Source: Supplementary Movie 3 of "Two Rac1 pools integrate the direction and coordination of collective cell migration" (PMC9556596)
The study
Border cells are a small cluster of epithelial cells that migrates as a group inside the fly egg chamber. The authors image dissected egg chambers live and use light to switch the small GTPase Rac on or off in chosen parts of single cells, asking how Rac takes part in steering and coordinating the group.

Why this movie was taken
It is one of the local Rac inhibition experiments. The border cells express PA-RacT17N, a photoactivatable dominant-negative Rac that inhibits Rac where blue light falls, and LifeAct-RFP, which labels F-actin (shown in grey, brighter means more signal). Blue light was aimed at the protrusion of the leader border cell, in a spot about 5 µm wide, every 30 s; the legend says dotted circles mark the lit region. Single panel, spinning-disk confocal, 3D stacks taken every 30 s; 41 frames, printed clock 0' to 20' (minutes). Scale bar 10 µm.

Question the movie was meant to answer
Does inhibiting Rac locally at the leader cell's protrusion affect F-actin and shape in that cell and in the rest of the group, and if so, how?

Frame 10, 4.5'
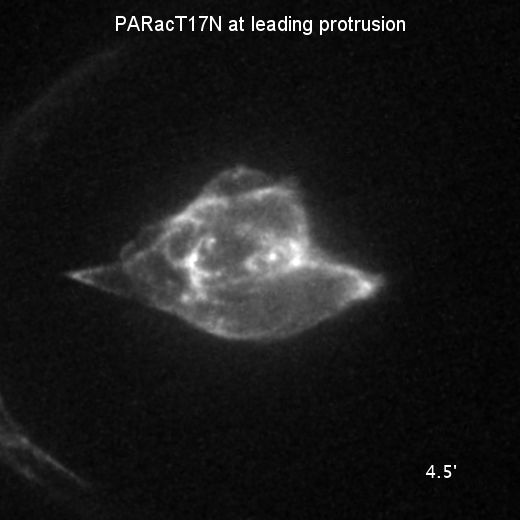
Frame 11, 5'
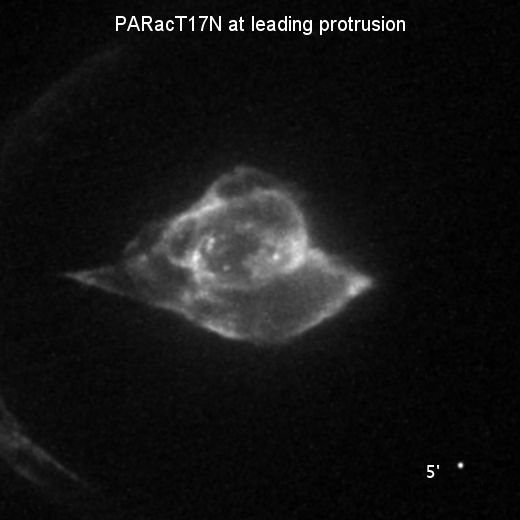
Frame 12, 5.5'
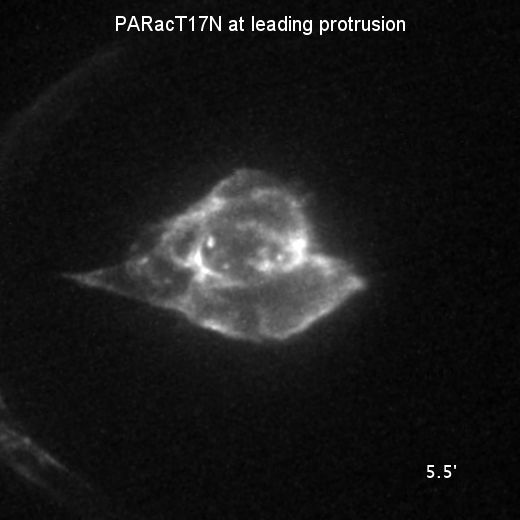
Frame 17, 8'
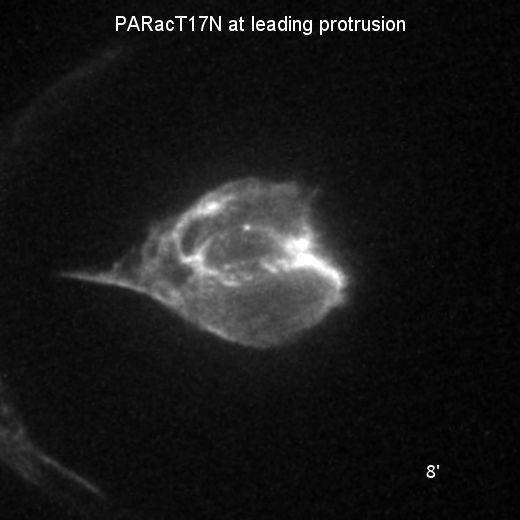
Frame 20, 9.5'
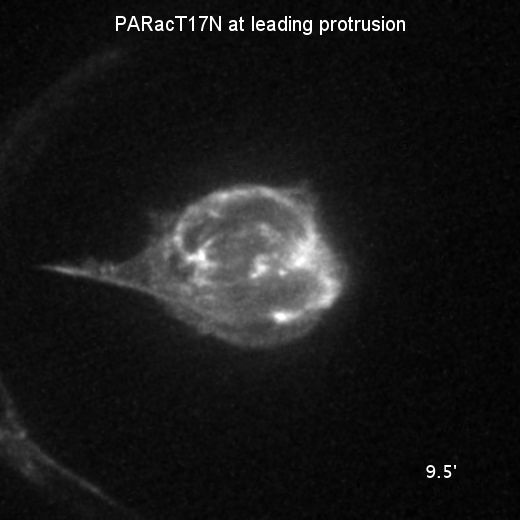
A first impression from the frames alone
Leader F-actin alternates repeatedly between its follower junction side and its outer edge, with a cycle of roughly 3 to 4.5 minutes. Seen: F-actin is strong on the follower-facing edge or junction near 4', 7-8', 12-12.5' and 16', and each time the outer edge brightens about 1 to 1.5 min later, near 5.5-6', 9', 13.5-14' and 17-17.5'. The notes list the outer-edge pulses but not the repeated order. Inference: this could be a travelling actomyosin or excitable actin wave passing around the blocked front, or two cortical domains competing for actin. Light arrives every 30 s, so the pulse interval does not simply copy the illumination schedule. With only about four cycles, chosen by eye, the regularity may be chance.

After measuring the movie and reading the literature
Leader-cell actin pulses; regular alternation not established
In one movie where Rac is blocked at the leading protrusion, F-actin pulses flicker along the front of the leader border cell, and in one of four claimed cycles a pulse clearly runs from the neighbour-facing side to the outer side, but a regular alternation is not shown and such pulses are already known in these cells.

The tests that would settle the mechanism (myosin imaged in this condition, fast 3D sampling, and a light-insensitive control lit at the protrusion) cannot be run on these files. The tests of regularity that could be run mostly came out against it.

When Rac is inhibited at the leading protrusion, the protrusion retracts and the border cell group rounds up. In this one movie, F-actin in the leader does not simply build up: it flares in pulses along the front cortex. The outer edge brightens strongly at 6 and 9 min and weakly at 2.5, 13.5 and 18.5 min; the follower-facing edge is strongest at 8, 10.5 and 16.5 min. Brightness scaling, splicing and saturation do not explain this.

The claimed alternation holds clearly in 1 of 4 cycles: a bright band slides from the follower side at 8 min, past the tip, to the outer edge at 9 min. A weaker sweep at 4.5-6 min starts at the tip. The two later cycles stay mostly near the tip.

No band has a period above correlated noise. A follower-to-outer lag of 0.5-1.5 min appears with one region definition (p=0.021) but not when regions follow the outline (p 0.14-0.42), where the strongest correlation has the opposite order. The lateral edge brightens with or just before the outer edge, which also does not fit a wave coming only from the tip. In favour, contrast at the claimed times beats nearly all circular shifts, but those times were chosen from the same movie. A weak cycle would often be missed: 28-47% detection at moderate signal.

The likely explanation, inferred and not tested here, is pulsed actomyosin on the supracellular cable, which the authors show strengthens as protrusions vanish (Fig 3; Supp Fig 5g-i). They show moving myosin pulses on wild-type cables, myosin pulses a few minutes apart in a leader made tight by a different light treatment, and a wild-type F-actin pulse of about two minutes. Wild-type Movie 1 shows cortical F-actin changing sides once in 200 s; Movie 2 does not. Independent work reports myosin puncta of about 70 s on border cells.

What remains new is narrow: the path of one clear and one partial pulse across one leader's front after protrusion-targeted inhibition. Projection and depth motion are not excluded. Verdict: real pulses, one clear sweep, regular alternation unproven, a new case of known border-cell actomyosin pulsing, low interest.

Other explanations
1) Independent, irregular pulses at several cortical sites read by eye as a cycle. For: no period above AR(1), lag depends on ROI, opposite-order correlation in the outline ROI, later cycles stay near the tip. Against: one, perhaps two, events move continuously. About 0.6 for the regular pattern; compatible with the best explanation of what the pulses are.
2) An autonomous excitable actin wave in the leader set off by local Rac block. For: the sweep(s). Against: 1-2 events, no demonstrated period, pulsing also in wild type. About 0.1.
3) Two cortical domains competing for actin. For: zero-lag r=-0.56, follower vs outer edge, ray ROI. Against: p=0.19, and -0.06 in the outline ROI. About 0.1.
4) Depth motion or turning under projection. For: the arc curls inside the silhouette at 9-9.5' and late frames show concentric rings. Against: the 8-9' brightening moves along the outline without matching outline motion. About 0.15; untested because no z data.
5) Display scaling, bleaching correction or saturation. Against: raw and normalised agree, outer arc unclipped. Under 0.03.

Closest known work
Nearest, PMC9556596 (source, opened): same tissue, pulsed cable actomyosin, similar few-minute spacing; differs because its pulse data are myosin in wild-type or cable-targeted groups. Left as new: only the path of one clear (and one weaker) F-actin pulse across a leader's front after protrusion-targeted inhibition.
PMC8547955 (opened): transient myosin puncta on border cells, mean lifetime 70 s in controls and 152 s without Fascin; no light manipulation, no side-to-side order. It cites Majumder 2012 and Aranjuez 2016 on myosin cycling (not opened).
PMC10659369 (not opened, search abstract only): actomyosin waves in Drosophila egg chambers after RhoGEF/RhoGAP relocalisation; cell type not checked.
PMC5904302 and PMC9206115 (not opened, search abstracts only): cortical waves and excitability in general.

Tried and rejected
Regular 3-4.5 min oscillator: no spectral peak above AR(1). Fixed follower-to-outer lag: only one ROI definition, weaker without the 8-9' event, and the opposite order is stronger in the base outline ROI. Whole-group synchrony: far top edge vs outer edge about 0 in the base outline but 0.38 at one threshold, so not excluded outright; r=0.09 top/bottom. Brightness scaling, splicing, saturation: rejected. Direct copying of the light schedule: light every 30 s does not set minute-scale spacing. Limits: ROIs and smoothing were chosen after viewing the movie, several were tried with no multiple-test correction, and power is low for weak cycles. Untestable here: myosin, depth, protrusion-targeted light-insensitive control.

